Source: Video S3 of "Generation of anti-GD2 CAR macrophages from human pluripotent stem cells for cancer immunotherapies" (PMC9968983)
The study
The authors insert a chimeric antigen receptor (CAR) against GD2, a ganglioside on the surface of neuroblastoma cells, into the AAVS1 locus of human pluripotent stem cells, differentiate these into macrophages (CAR-Ms), and test how they behave towards tumour cells.

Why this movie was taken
It is part of the in vitro tests. CAR-Ms (probably from the H9 line) share a dish with human CHLA-20-AkaLuc-GFP neuroblastoma cells, at three macrophages per tumour cell. Green is GFP, carried by the tumour cells; the macrophages have no stated fluorescent label and are seen only in the greyscale transmitted-light image. The paper describes the macrophages as large, about 20 µm across. Single panel, time-lapse over about one day, 70 frames; the exact interval is not given, and there is no printed clock or scale bar.

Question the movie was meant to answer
Over a day together, how do the macrophages and the GFP-labelled tumour cells interact, and does the green signal change in amount or location?

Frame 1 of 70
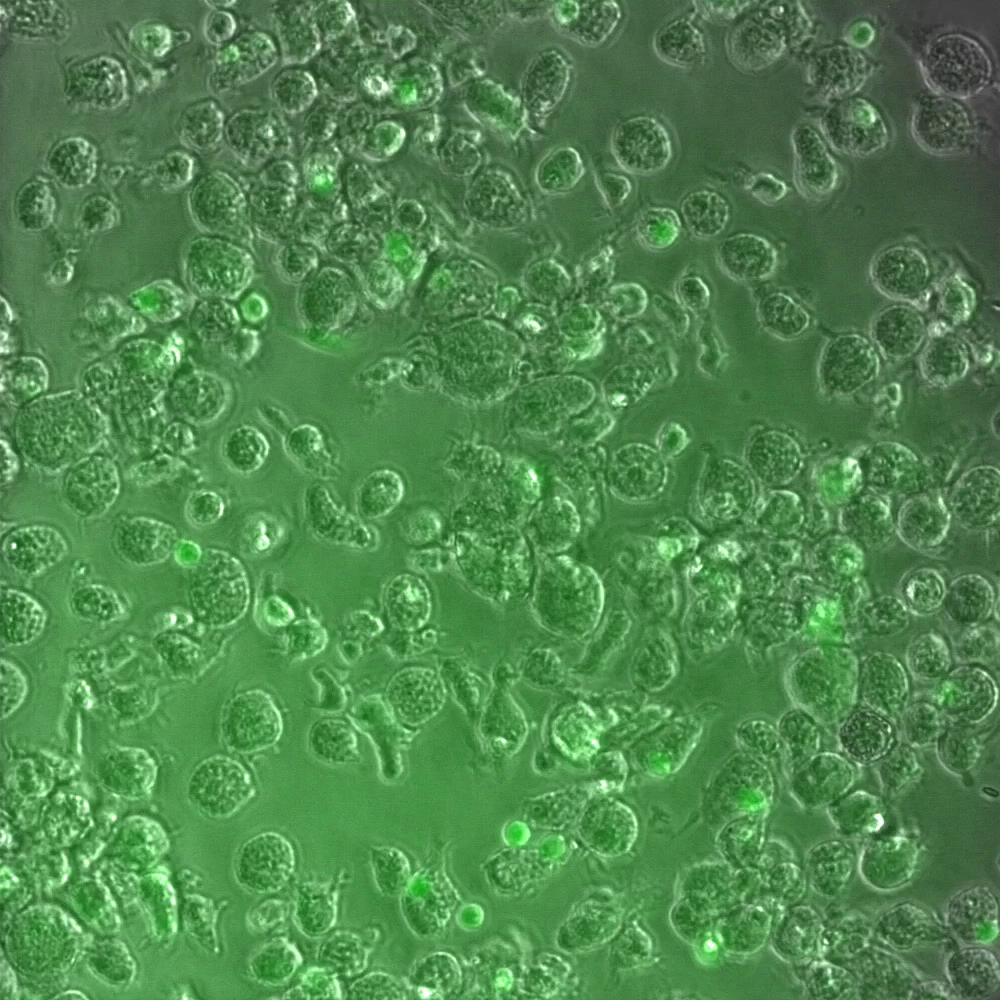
This dish pairs a predator with its prey: macrophages made from human pluripotent stem cells, and GD2-bearing neuroblastoma cells that carry GFP. A macrophage normally judges a target by balancing "eat me" and "don't eat me" cues; the anti-GD2 CAR adds a direct recognition route. In other phagocytic systems, clustering of such receptors triggers kinase signalling and actin remodelling, so the membrane wraps the target and seals it into a phagosome, which then acidifies and digests it. GFP therefore works as a cargo tracer: it should move with a living tumour cell, appear inside a macrophage after uptake, and fade as acid and proteases act on it.

The co-culture already looks well mixed. Large, rounded, granular cells, probably macrophages, dominate, as expected at three to one, and many sit in crowded clusters. Few cells are strongly GFP-positive. Some GFP lies in small, smooth spheres, which may be rounded or dying tumour cells or their fragments; other GFP forms compact patches within or over larger granular cells, so some engulfment may have preceded filming. A single plane cannot separate ingestion from overlap. The broad, uneven GFP-channel haze extends across cell-free areas, so weak signal over a cell does not identify it as tumour.

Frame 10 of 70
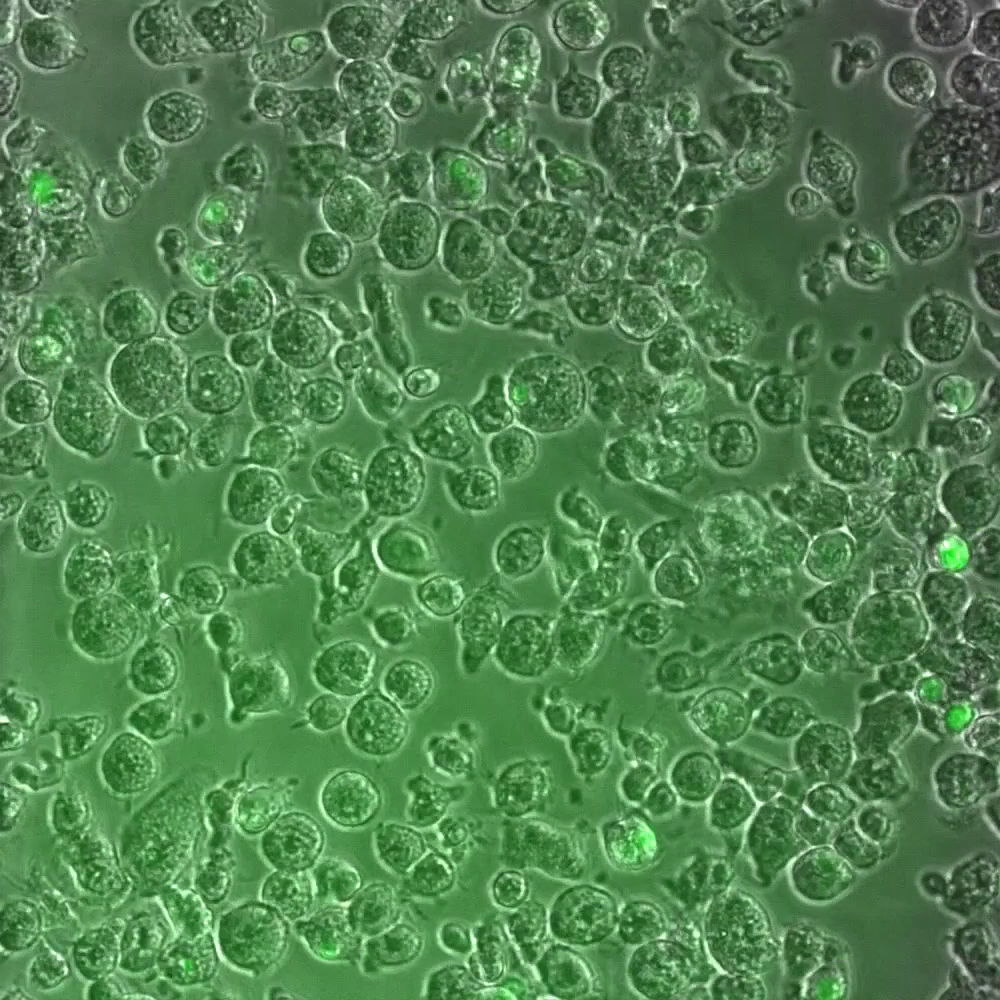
The tumour GFP is shifting from free-standing bodies to patches associated with larger cells, as expected if the macrophages are clearing the field. Over what is probably about three hours, distinct GFP bodies roughly halve, from about 27 to 13, and the small, smooth spheres leave the open spaces mostly within the first hour or so. In the wild-type movie GFP bodies become more numerous over the same frames although the haze falls faster, so fading of the channel alone does not explain the loss, and the CAR probably contributes.

The clearest cargo is in a very large granular cell. From about frame 3 it carries one GFP patch, which travels with it and then contracts, within a frame, from a broad cap to a compact spot about two-thirds as wide. A phagosome condensing its contents would look like this, though the uptake itself is not visible.

The strongest GFP body, among crowded cells, goes from irregular to stretched to compact and shifts with its neighbours, so its displacement does not show transport. Another GFP sphere enters at the opposite edge and settles there. I cannot follow one free sphere through capture to fading; escape from the plane or field is possible, and a focus change sharpens the last frame.

The cells rearrange continually and some crowded clusters loosen, so macrophages probably keep meeting new targets.

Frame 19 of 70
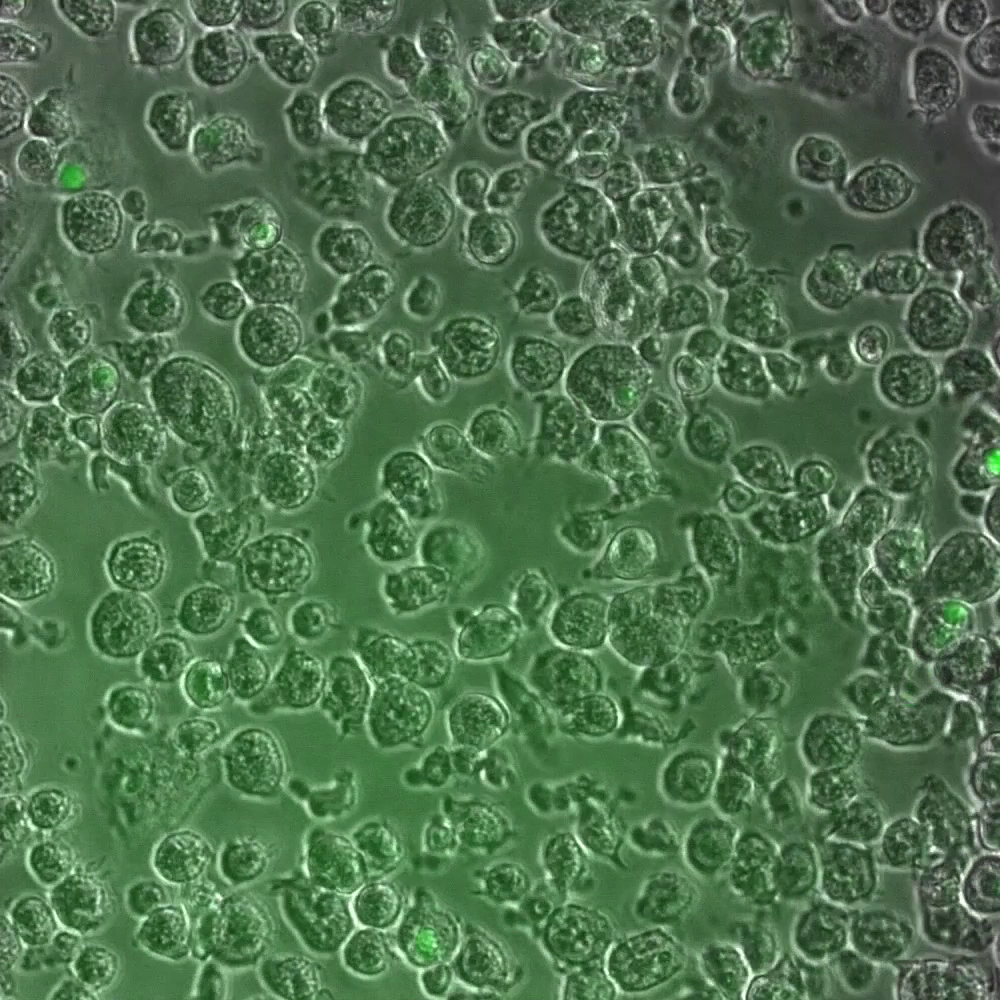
Macrophages are holding and processing tumour material while the field keeps losing GFP. Over about three hours distinct GFP bodies fall from about 13 to 7. In the wild-type movie they stay about as numerous over the same frames and grow larger and brighter, as living, spreading tumour cells would.

The best evidence of cargo is still the very large granular cell: it moves through the crowd with its compact GFP patch, which shifts from one side of the cell to the other. Such co-movement favours cargo in a phagosome over chance overlap, though firm surface attachment remains possible. A smaller, rounded granular cell also carries a patch for about two hours.

A pair of GFP bodies travels together, comes to lie within the outline of one rounded cell, and ends as one compact patch plus fainter, irregular pieces. This fits cargo breaking up inside a phagocyte, but a dying tumour cell fragmenting on its own could look similar.

Near the opposite edge, a bright GFP sphere rests on a thin, widely spread granular cell, probably a flattened macrophage, and barely dims. The strongest body drops out of view before a similar one appears at the field's edge; its identity is uncertain. Dimming of single patches may include bleaching, because dead cargo makes no new GFP.

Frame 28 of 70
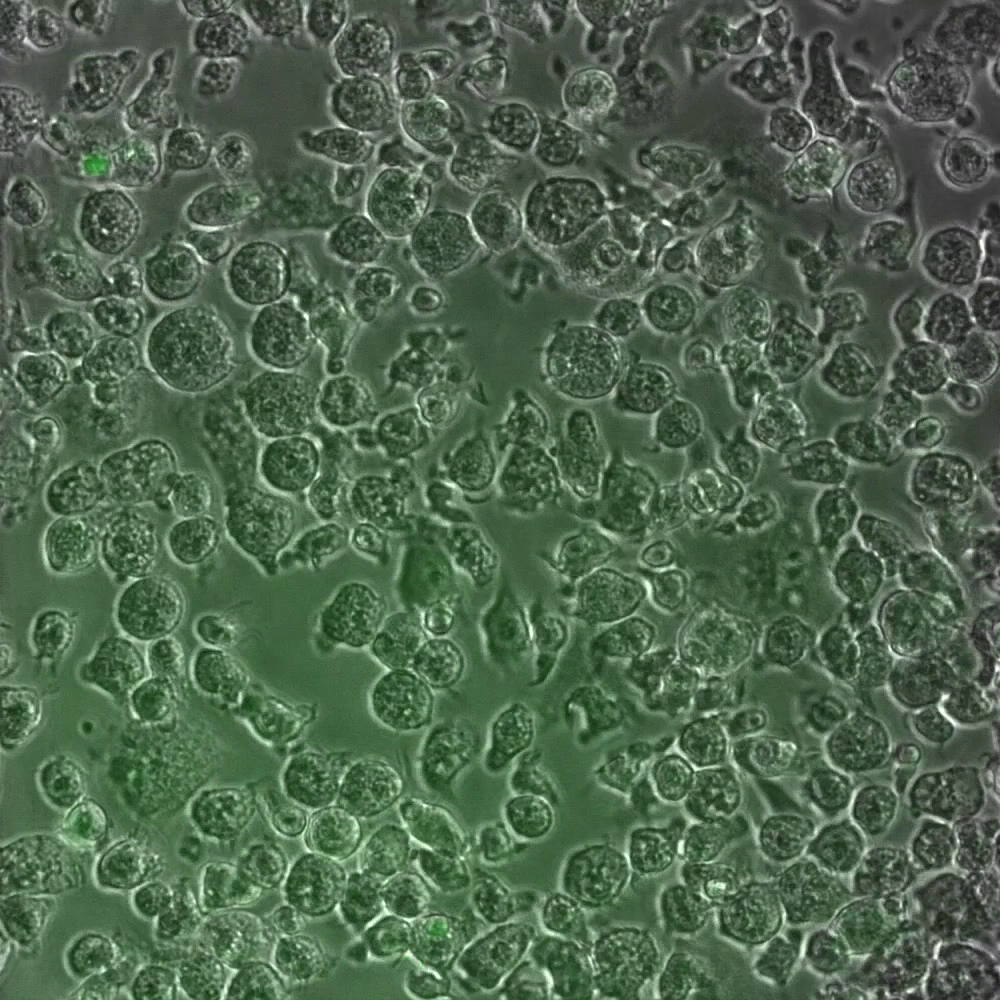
The balance is tipping from GFP-bearing cargo towards loss of GFP, as expected if ingested tumour material is being broken down faster than new material is taken up. Over roughly three hours distinct GFP bodies fall from about seven to two, while the wild-type movie keeps about three dozen. The very large granular cell loses its distinct patch in the second half of the interval, although the cell itself, or one very like it, remains nearby. Proteolysis, acid quenching or movement of the cargo out of focus could each explain this.

Loss is uneven. The cell carrying the paired GFP bodies moves to the field's edge, where a GFP-bearing rounded cell keeps reappearing before it is lost, so exit explains part of the decline. Another rounded granular cell near a different edge still holds a small patch. The GFP sphere near the opposite side keeps about four-fifths of its contrast while the haze around it falls by about half. It stays over the thin, spread granular cell and also touches a rounded granular neighbour with faint patches, so it may be held on, or inside, the spread cell.

A blurred cell with faint signal also persists and elongates. It is several times dimmer than typical spread tumour cells in the wild-type movie and no brighter than flat macrophage-like cells here, so a surviving tumour cell is possible but not favoured.

The other cells keep moving, several with tapered extensions, which suggests active crawling.

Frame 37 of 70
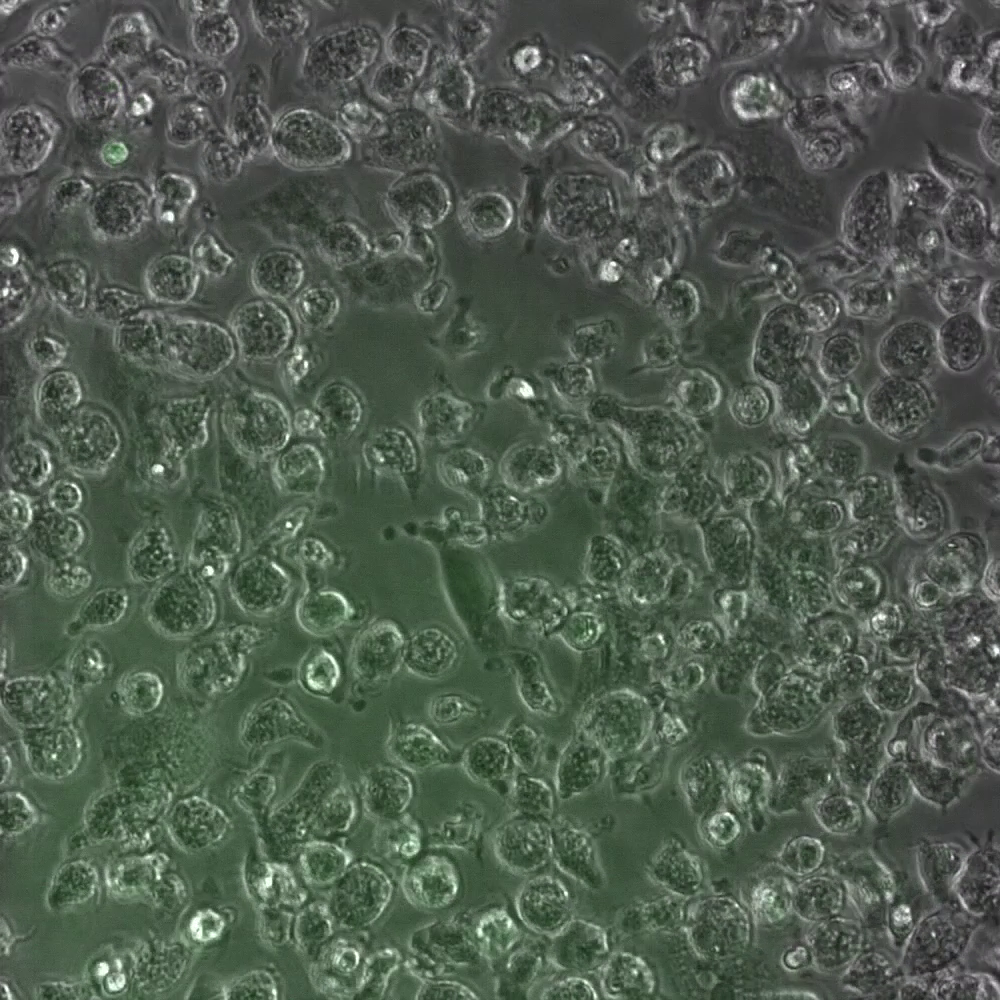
With no clear new captures, the system seems to be in a slow, late phase of clearance: little GFP-bearing target remains, while the macrophages keep moving. The one distinct GFP body stays almost in place for about three hours, then appears weaker, round and smooth, well below macrophage size. The rounded granular cell it touched moves away, but the body stays over the thin, spread granular cell beneath it and creeps only slightly. It is probably a rounded tumour remnant stuck to, or held inside, a flattened macrophage; one plane cannot tell which. Its contrast falls gradually before the focus change, which fits slow breakdown or bleaching of dead material better than a sudden capture.

The cells occupy two states. Rounded cells keep changing neighbours, while a few flat, granular ones stay put, probably macrophages spread on the dish. The blurred cell also holds its position but stretches into a spindle with a long process, so it is probably adherent and alive. Its faint signal barely exceeds the haze, unlike the bright spread tumour cells of the wild-type movie, so it may well be a macrophage.

The many refractile bodies appear abruptly with a focus change, so they are not evidence of sudden death, and the final drop in GFP cannot be read as digestion.

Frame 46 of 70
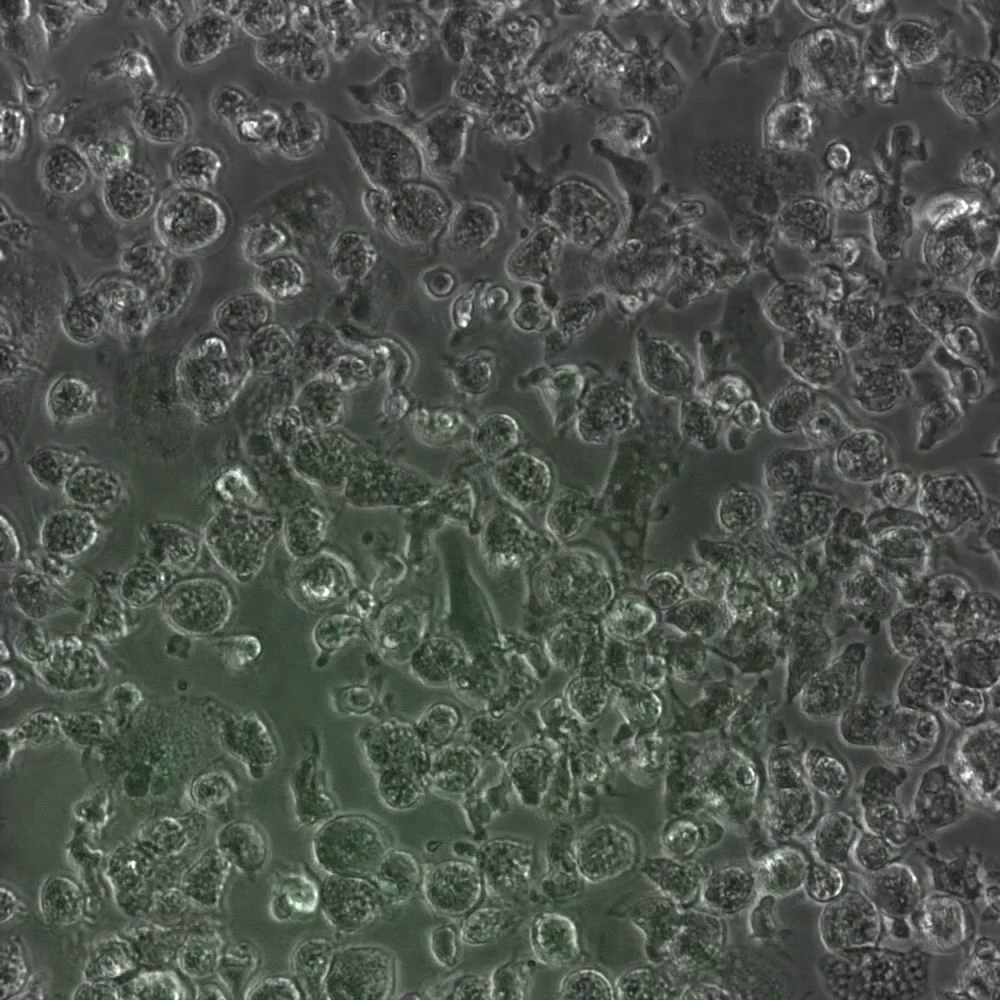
The last distinct tumour remnant is fading where it lies. For most of this interval (probably about three hours) it stays in place over the thin, spread cell as a small, round GFP body, losing about a quarter of its contrast. At the end a rounded granular cell in a tight group moves across it, and the GFP abruptly looks smaller, fainter and irregular. Uptake by the newcomer would look like this, but so would simple covering by a passing cell, and the last frame is also out of focus. Slow breakdown inside the spread cell or bleaching of dead material could explain the gradual part of the loss.

A second GFP-bearing body appears near the field's edge, shifts back and forth, then is lost from view. It is probably cargo carried by a moving cell, but I cannot see its capture. In the wild-type movie many bright tumour cells remain over the same frames, so this dish has lost far more than the channel's general fading would remove.

The spindle-shaped cell and a broad, flat granular cell hold their ground while rounded cells reshuffle around them, so most of the population still looks motile. Some large cells contain clear, rounded inclusions, perhaps vacuoles or phagosomes, without distinct GFP.

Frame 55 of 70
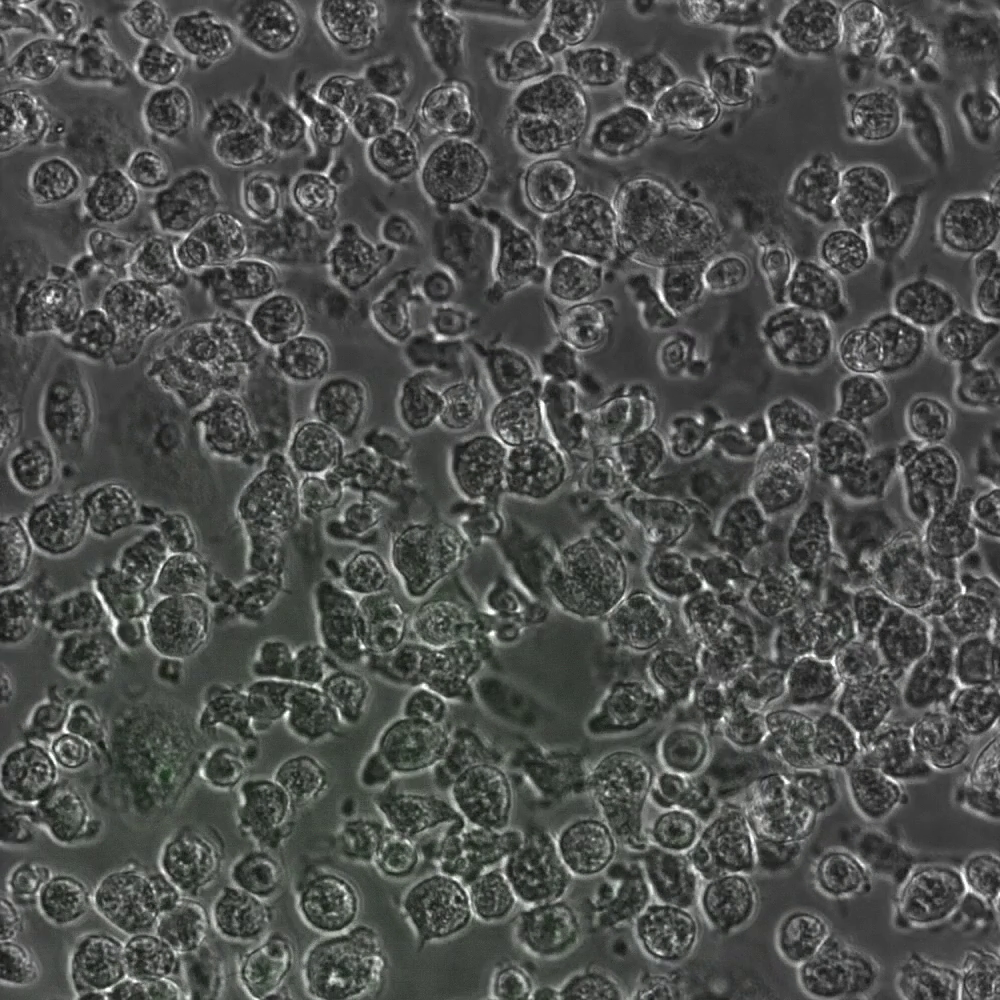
Almost no distinct tumour GFP is left, and what remains is weak. The last remnant comes back into view after the granular cell moves off it: for several frames it is again a small, round body in the same place, so that cell had probably only covered it. It then fades below detection midway through the interval. The local haze had already reached the bottom of the display range, so a dim remnant could persist unseen, and completed digestion cannot be told from bleaching.

One rounded, bright-rimmed cell with weak GFP appears near the field's edge, moves inward among macrophages over several frames, is briefly drawn into a teardrop, and ends as a small spot within a tight group. It is probably a dying tumour cell or a phagocyte with cargo; I see neither its capture nor its breakdown.

The broad, flat granular cell stays put and keeps one compact spot plus fainter granular signal. The spot holds its contrast while the haze falls by more than half. GFP is quenched in acidic lysosomes [PMC11864615], so so stable a spot fits autofluorescent storage material at least as well as undigested cargo. Nearby, a large granular cell with rounded inclusions persists without clear GFP, as a phagocyte with degraded contents might. Rounded cells continue to reshuffle, so the population remains motile.

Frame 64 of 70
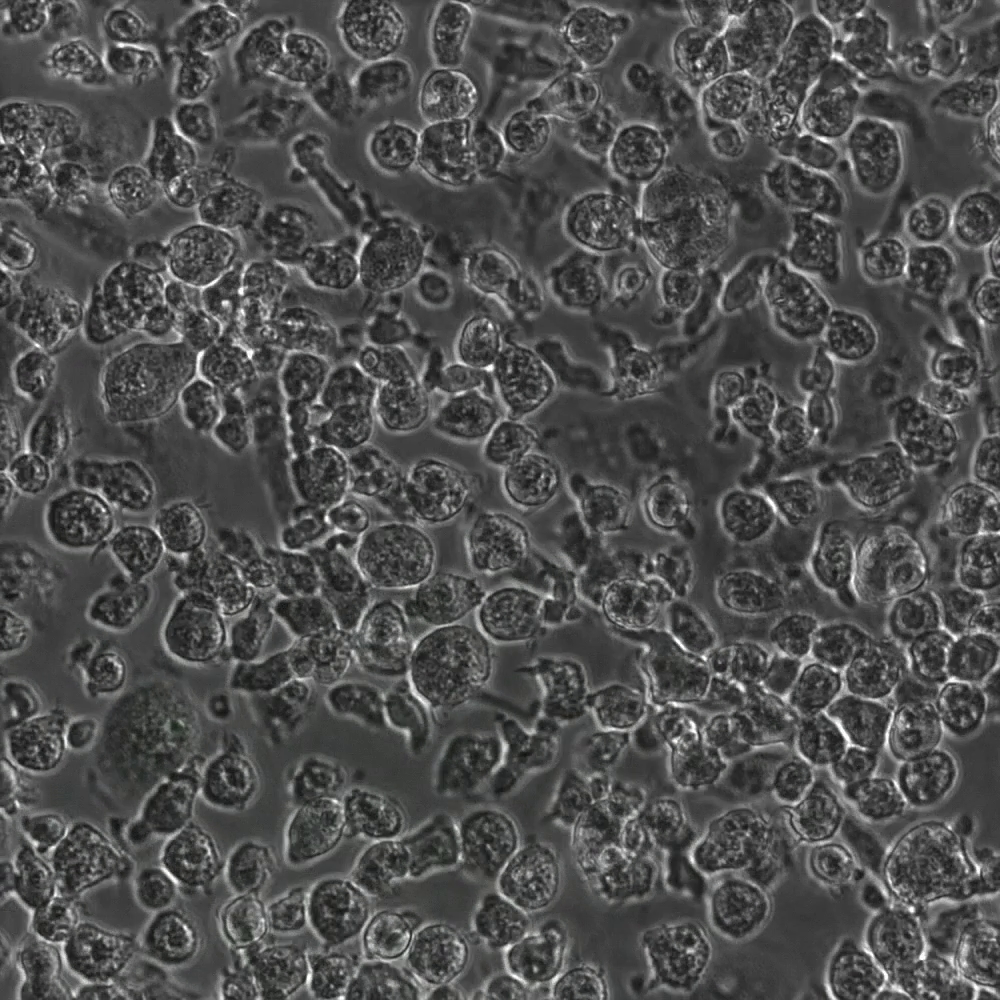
The co-culture is close to a post-clearance state: the macrophages persist in large numbers, and only weak, transient GFP-bearing bodies remain. Over roughly three hours, two rounded, bright-rimmed bodies with weak GFP can be followed for several frames. One shuttles among cells near the field's edge and is lost before the end; the other moves among the central cells and then cannot be followed. They may be dying tumour cells or macrophages with cargo, and neither gives a clear uptake event. In the wild-type movie strongly fluorescent tumour cells are still present over the same frames.

The broad, flat granular cell stays in place. Its compact GFP-channel spot dims by nearly half but is still visible at the end. By now most of the field sits at the bottom of the display range, so slow lysosomal breakdown, bleaching and display clipping cannot be separated.

Several large rounded cells hold clear or refractile inclusions without distinct GFP. These may be phagosomes with degraded contents, but ordinary vacuoles or engulfed dead macrophages would look similar.

Rounded cells still shift, some by a cell diameter or more between frames, while flat cells hold position. My earlier reading of this as motility was too firm: some loosely attached cells may simply be drifting, although their tapered, changing shapes suggest some crawl.

